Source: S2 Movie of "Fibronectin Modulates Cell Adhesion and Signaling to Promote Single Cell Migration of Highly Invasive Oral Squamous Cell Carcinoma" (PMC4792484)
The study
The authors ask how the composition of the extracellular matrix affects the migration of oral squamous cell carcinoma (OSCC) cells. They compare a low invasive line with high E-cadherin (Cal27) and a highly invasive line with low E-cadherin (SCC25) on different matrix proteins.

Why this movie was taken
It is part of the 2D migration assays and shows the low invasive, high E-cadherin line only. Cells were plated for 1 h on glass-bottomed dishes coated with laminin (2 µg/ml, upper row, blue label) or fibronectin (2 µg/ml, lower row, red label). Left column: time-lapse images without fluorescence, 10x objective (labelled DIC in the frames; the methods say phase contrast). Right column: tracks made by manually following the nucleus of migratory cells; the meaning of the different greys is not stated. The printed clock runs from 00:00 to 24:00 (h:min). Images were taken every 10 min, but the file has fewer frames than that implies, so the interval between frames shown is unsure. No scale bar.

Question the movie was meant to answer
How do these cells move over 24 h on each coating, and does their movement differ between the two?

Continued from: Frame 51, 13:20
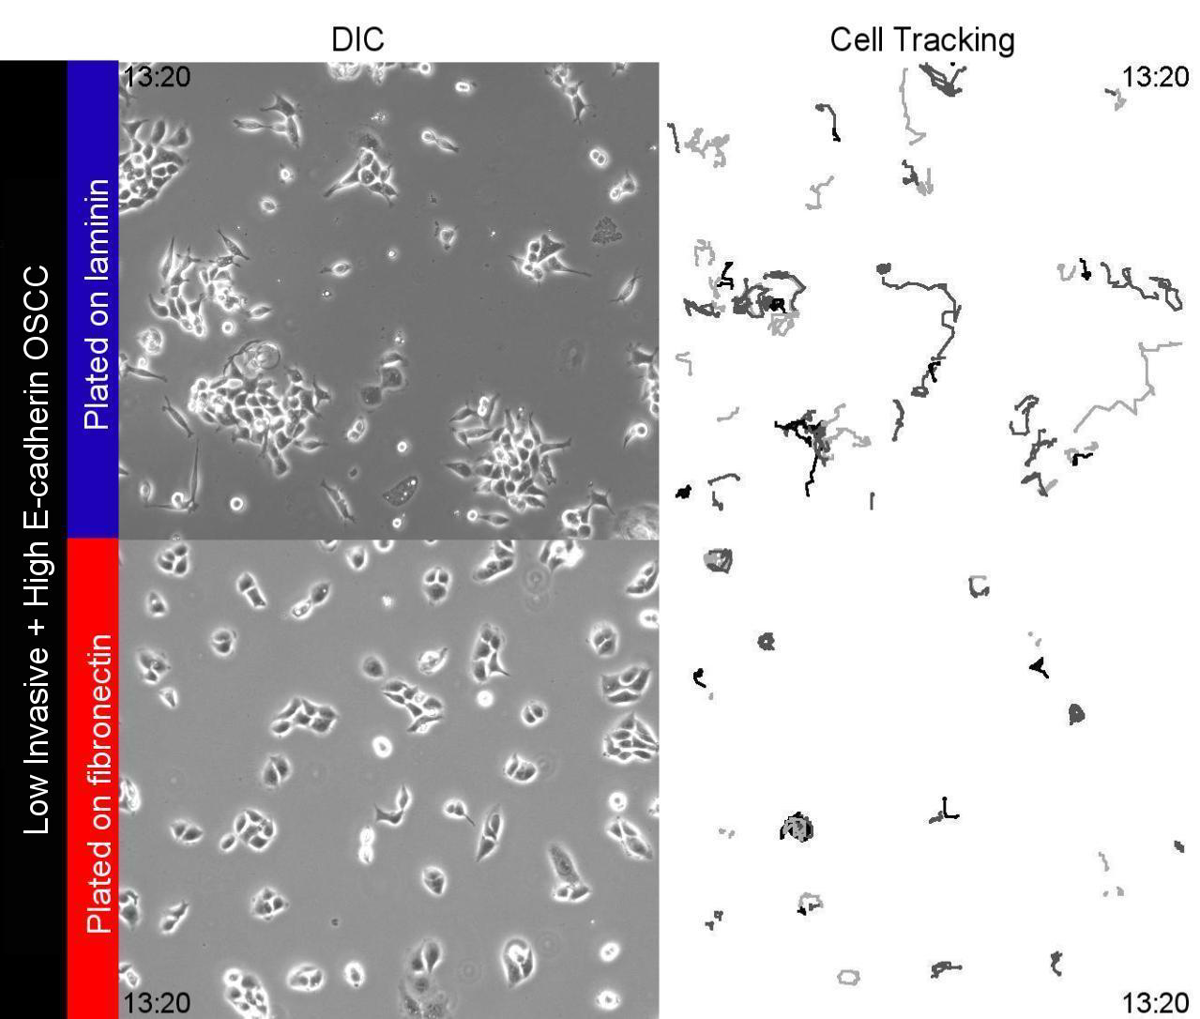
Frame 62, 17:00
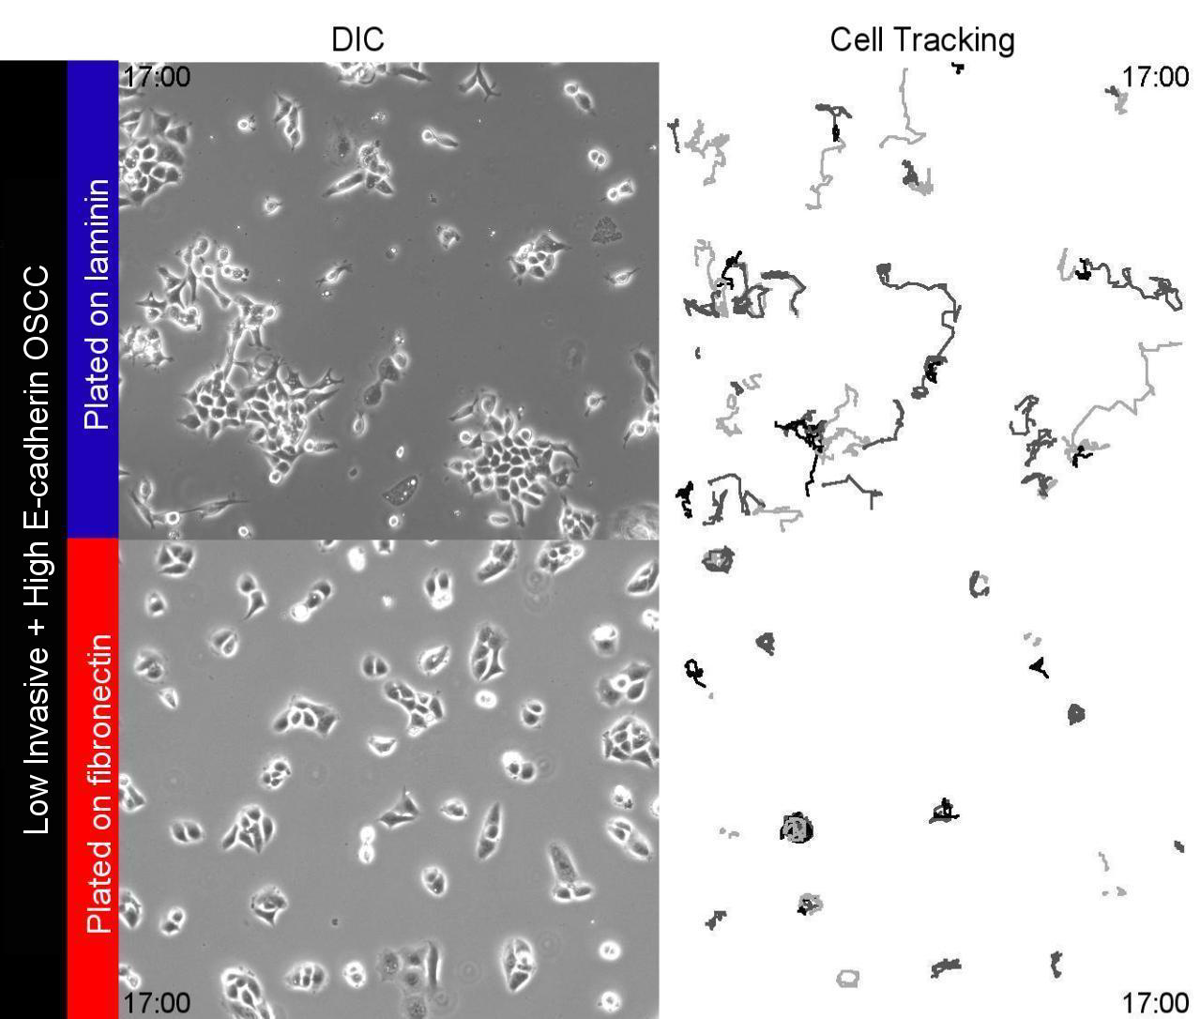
Cal27 cells on laminin are now mostly using motility to build larger cohesive groups. The left clump becomes joined to the group above it by a strand of stretched cells, present by 14:40 and still intact at 17:00, so this contact is lasting; E-cadherin junctions probably bear the tension along it. Single cells feed the same clump: one long spindle below it stays near its place, stretched between its two ends, until 15:40. It pulls in both ends, is compact by 16:00, then crawls about four rounded-cell widths to the clump's lower edge by 17:00. Long stretching between two grips probably holds a cell still, and releasing both frees it to move. In the right clump the inner cells pack into a polygonal sheet, but spindles still project from its margin; a small group nearby packs tightly. Cohesion therefore grows without ending edge protrusion. Neither clump travels far as a unit.

On fibronectin, islands still shuffle in place and tracks barely extend beyond their old outlines, but division continues. A lone flat cell rounds at 13:40 and is a pair by 14:40, and one cell in a small group rounds at 15:40 and splits by 17:00. Growth there continues without dispersal.

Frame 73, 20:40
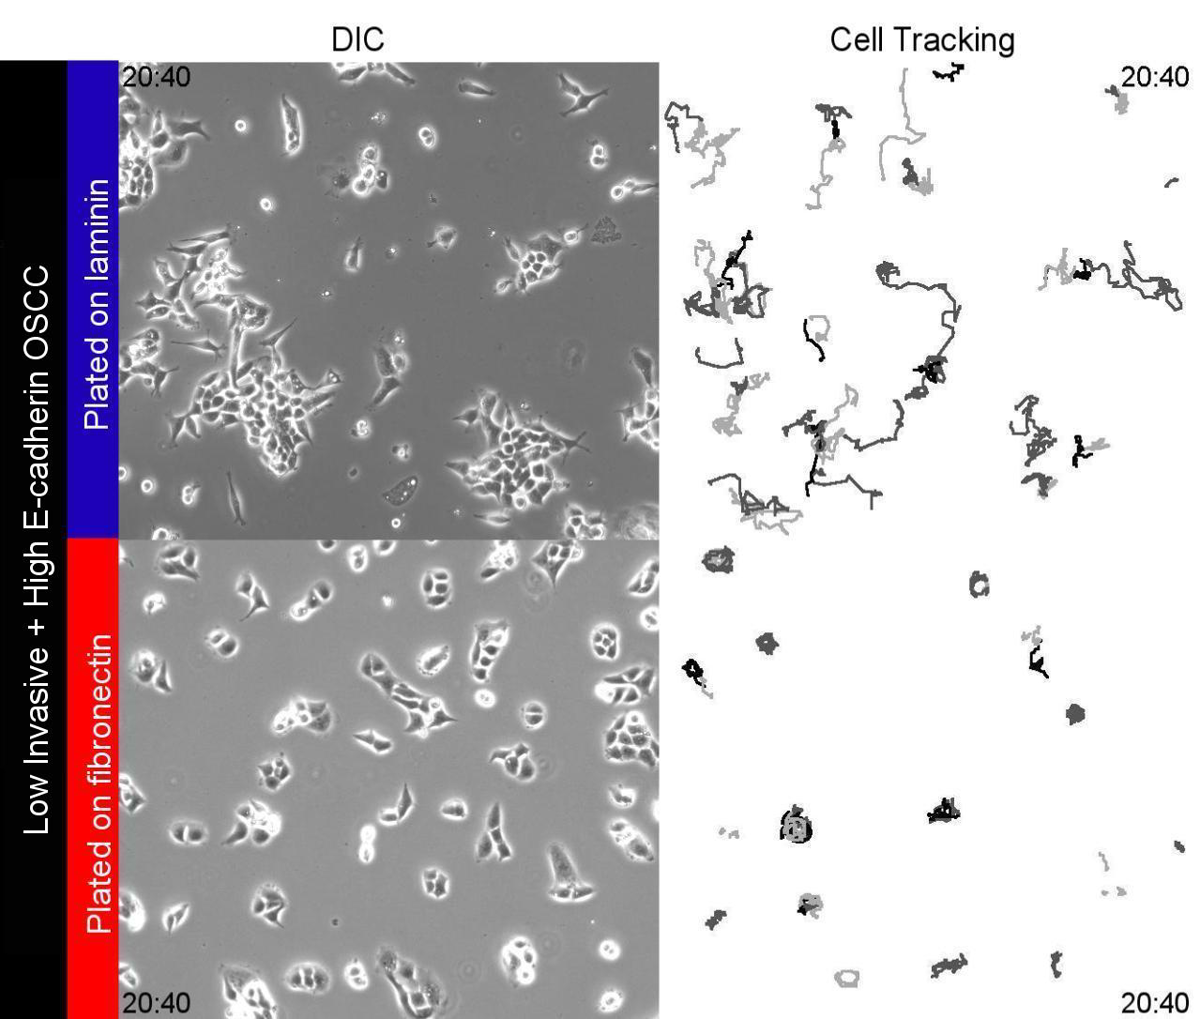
Cal27 cells on laminin keep protruding at the edges of their groups while the interiors fill. The right clump packs more polygonal cells inside, and its margin cells still point outward on several sides at 20:40. The left clump likewise sprouts spindles while keeping its stretched bridge to the upper group. Edge cells probably combine actin-driven protrusion with actomyosin retraction, while E-cadherin holds the interior. Because spikes point in different directions, pulls probably cancel, and the right clump spreads a little without advancing. Division also releases crawlers: at the edge of the tight group at the top of the bridge, a cell rounds at about 17:20 and is two-lobed at 17:40. Two tracks begin there at 18:20, and armed cells, probably its daughters, move off along diverging paths.

On fibronectin, growth stays local and comes from visible divisions. A bright, rounded group passes through repeated rounding and splitting between 17:40 and 19:20 and flattens into a tight cluster of six or seven cells. In a nearby trio the top cell rounds at 16:40 and divides, leaving four by 18:40. The central island lengthens and takes in the pair formed at its end, yet most tracks merely thicken in place: growth builds colonies without dispersing them.

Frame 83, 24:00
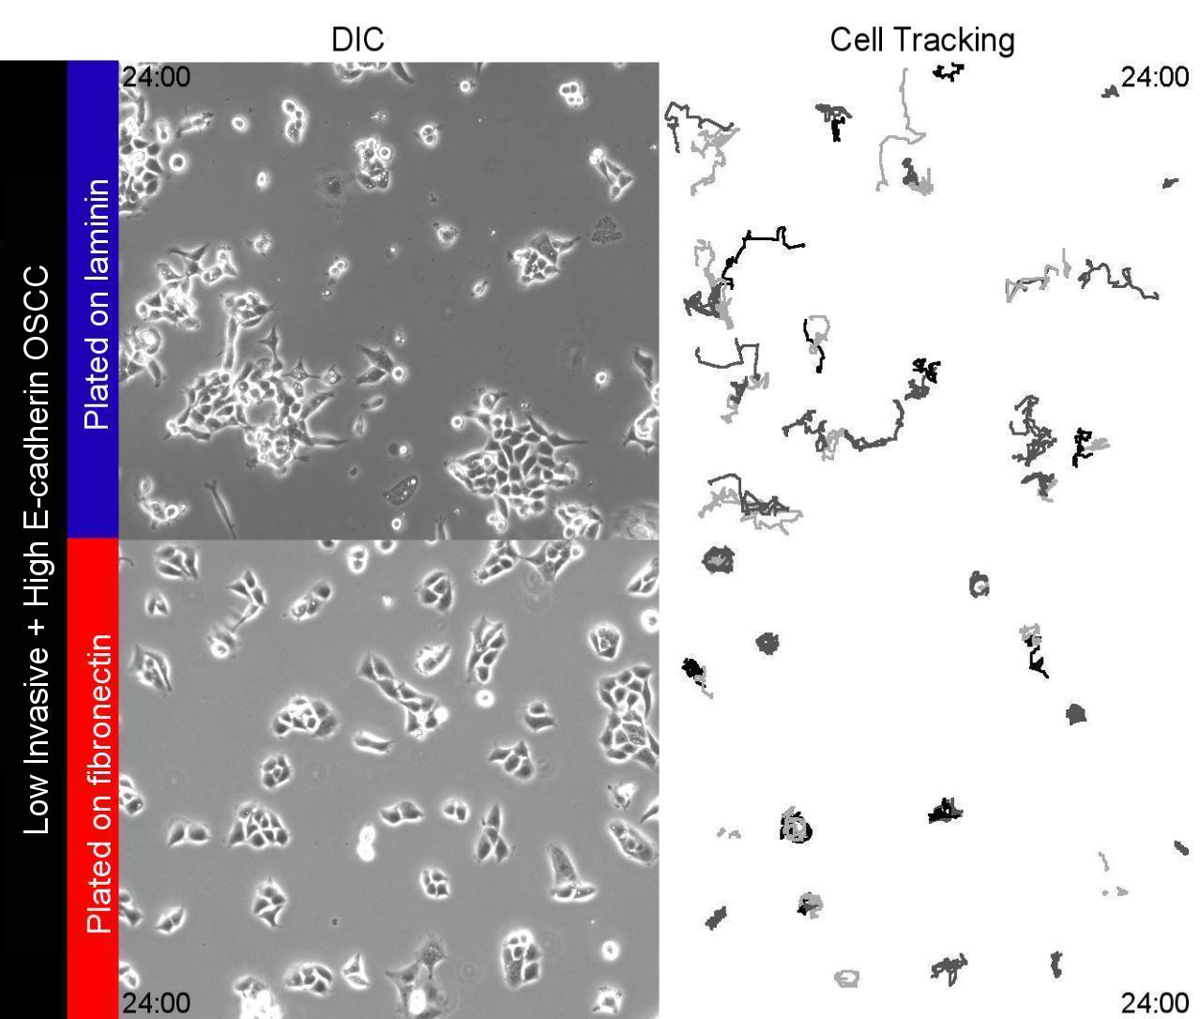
Cal27 cells on laminin keep exchanging between groups and open matrix to the end. A spindle leaves the upper-left group, stands clear by 22:20 and moves on until about 23:00, then rounds nearby by 24:00, while the group behind it compacts. That compaction breaks a link: stretched cells still join it to the tight group at the top of the bridge at 22:40, but from about 23:00 a clear gap opens. The bridge from that tight group down to the left clump holds. An elongated cell beside the left clump meets its edge cells around 23:00, but by 24:00 it has shortened and the link is doubtful. Such contacts probably last only when E-cadherin junctions outlast the pull. The right clump stays spiky and in place, so collective advance remains unproven.

On fibronectin, islands divide, flatten and fuse. Both cells of a flat pair round by 21:40 and leave about four joined cells by 23:00, one of which then stretches to a bright neighbour. A bright cluster becomes a polygonal sheet as its divisions finish, and two neighbouring groups join. Division and spreading close short gaps without real crawling.

Over 24 h, laminin thus supports more displacement, fibronectin local turning and colony growth. Several long laminin tracks are erased or shortened near the end, so the final plot understates that difference; selective tracking and uneven seeding limit its strength.

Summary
Cal27 cells balance integrin grip on the coating against adhesion to neighbours, probably through E-cadherin; actin protrusion and actomyosin contraction act on both, and division keeps adding cells. At 00:00 most are round. By 03:40 many cells on fibronectin have flattened, while on laminin many isolated cells stay round and clump-edge cells become spindly and crawl. From 07:00 to 13:20, single cells on laminin cross open matrix in bouts, changing shape and direction, and some join neighbours; sisters often separate. By 14:40 the left clump is linked to the group above by a stretched bridge whose lower part lasts to 24:00, although the upper group parts from it at about 23:00. Clump interiors pack into sheets, but edges keep protruding, and neither large clump clearly travels. On fibronectin, cells stay near their starting places and round up, divide and stay joined: about forty such divisions can be followed in this field. Daughters turn or shuffle locally, and colonies grow by division plus merging of close neighbours. Grip that releases faster on laminin could explain the difference, but adhesion was not measured.

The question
The movie answers this partly. On laminin, single cells follow long, winding paths and clump edges rearrange; on fibronectin, cells mostly circle or shuffle within about an island's width. The contrast is visible at 07:00 and clearest at 17:00, when long laminin tracks sit above compact fibronectin knots; it persists at 24:00, although several laminin tracks have by then been removed or shortened. Fibronectin does not by itself stop crawling: in the companion movie, the low E-cadherin line travels far on it, so the confinement here depends on the cell line, perhaps on its junctions. Single-cell migration on laminin is well supported. Collective migration, marked by the authors at 09:40, is not: neighbours' tracks diverge and clumps stay put. One field per coating, uneven seeding, selective tracking and no scale bar prevent firm speeds or effect sizes.

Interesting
1. Some fibronectin pairs rotate soon after the division that makes them. In one, the boundary between daughters turned the same way in 17 of 18 steps from 07:00 to 13:00, nearly two turns, while another pair hardly turned. Cohesive cells may convert balanced protrusions into turning. Fairly sure for that pair; the 20-minute sampling leaves the exact rate uncertain. Image every 2 minutes with a nuclear label, then block E-cadherin or Rac.

2. Many isolated cells on laminin remain round at 07:00, and some spread hours later, although laminin supports the longer paths; some even appear to divide while round. Cells may need to secrete matrix or mobilise laminin-binding integrins first, or the usable ligand may be sparse. Cal27 cells in culture mainly use integrin α6β4 and have laminin-332 in their adhesions (PMC8716755). The delay is clear, its cause unknown. Vary coating density, stain deposited laminin-332, and block α3 or α6 integrin.

3. Division seems to have opposite outcomes on the two coatings: fibronectin daughters usually stay joined, whereas several laminin daughters grow arms and separate. Stronger re-spreading grip or junctions on fibronectin could hold sisters together. Moderately sure, since few laminin divisions lie in the open. Score sister separation over many isolated divisions, with and without an E-cadherin-blocking antibody.

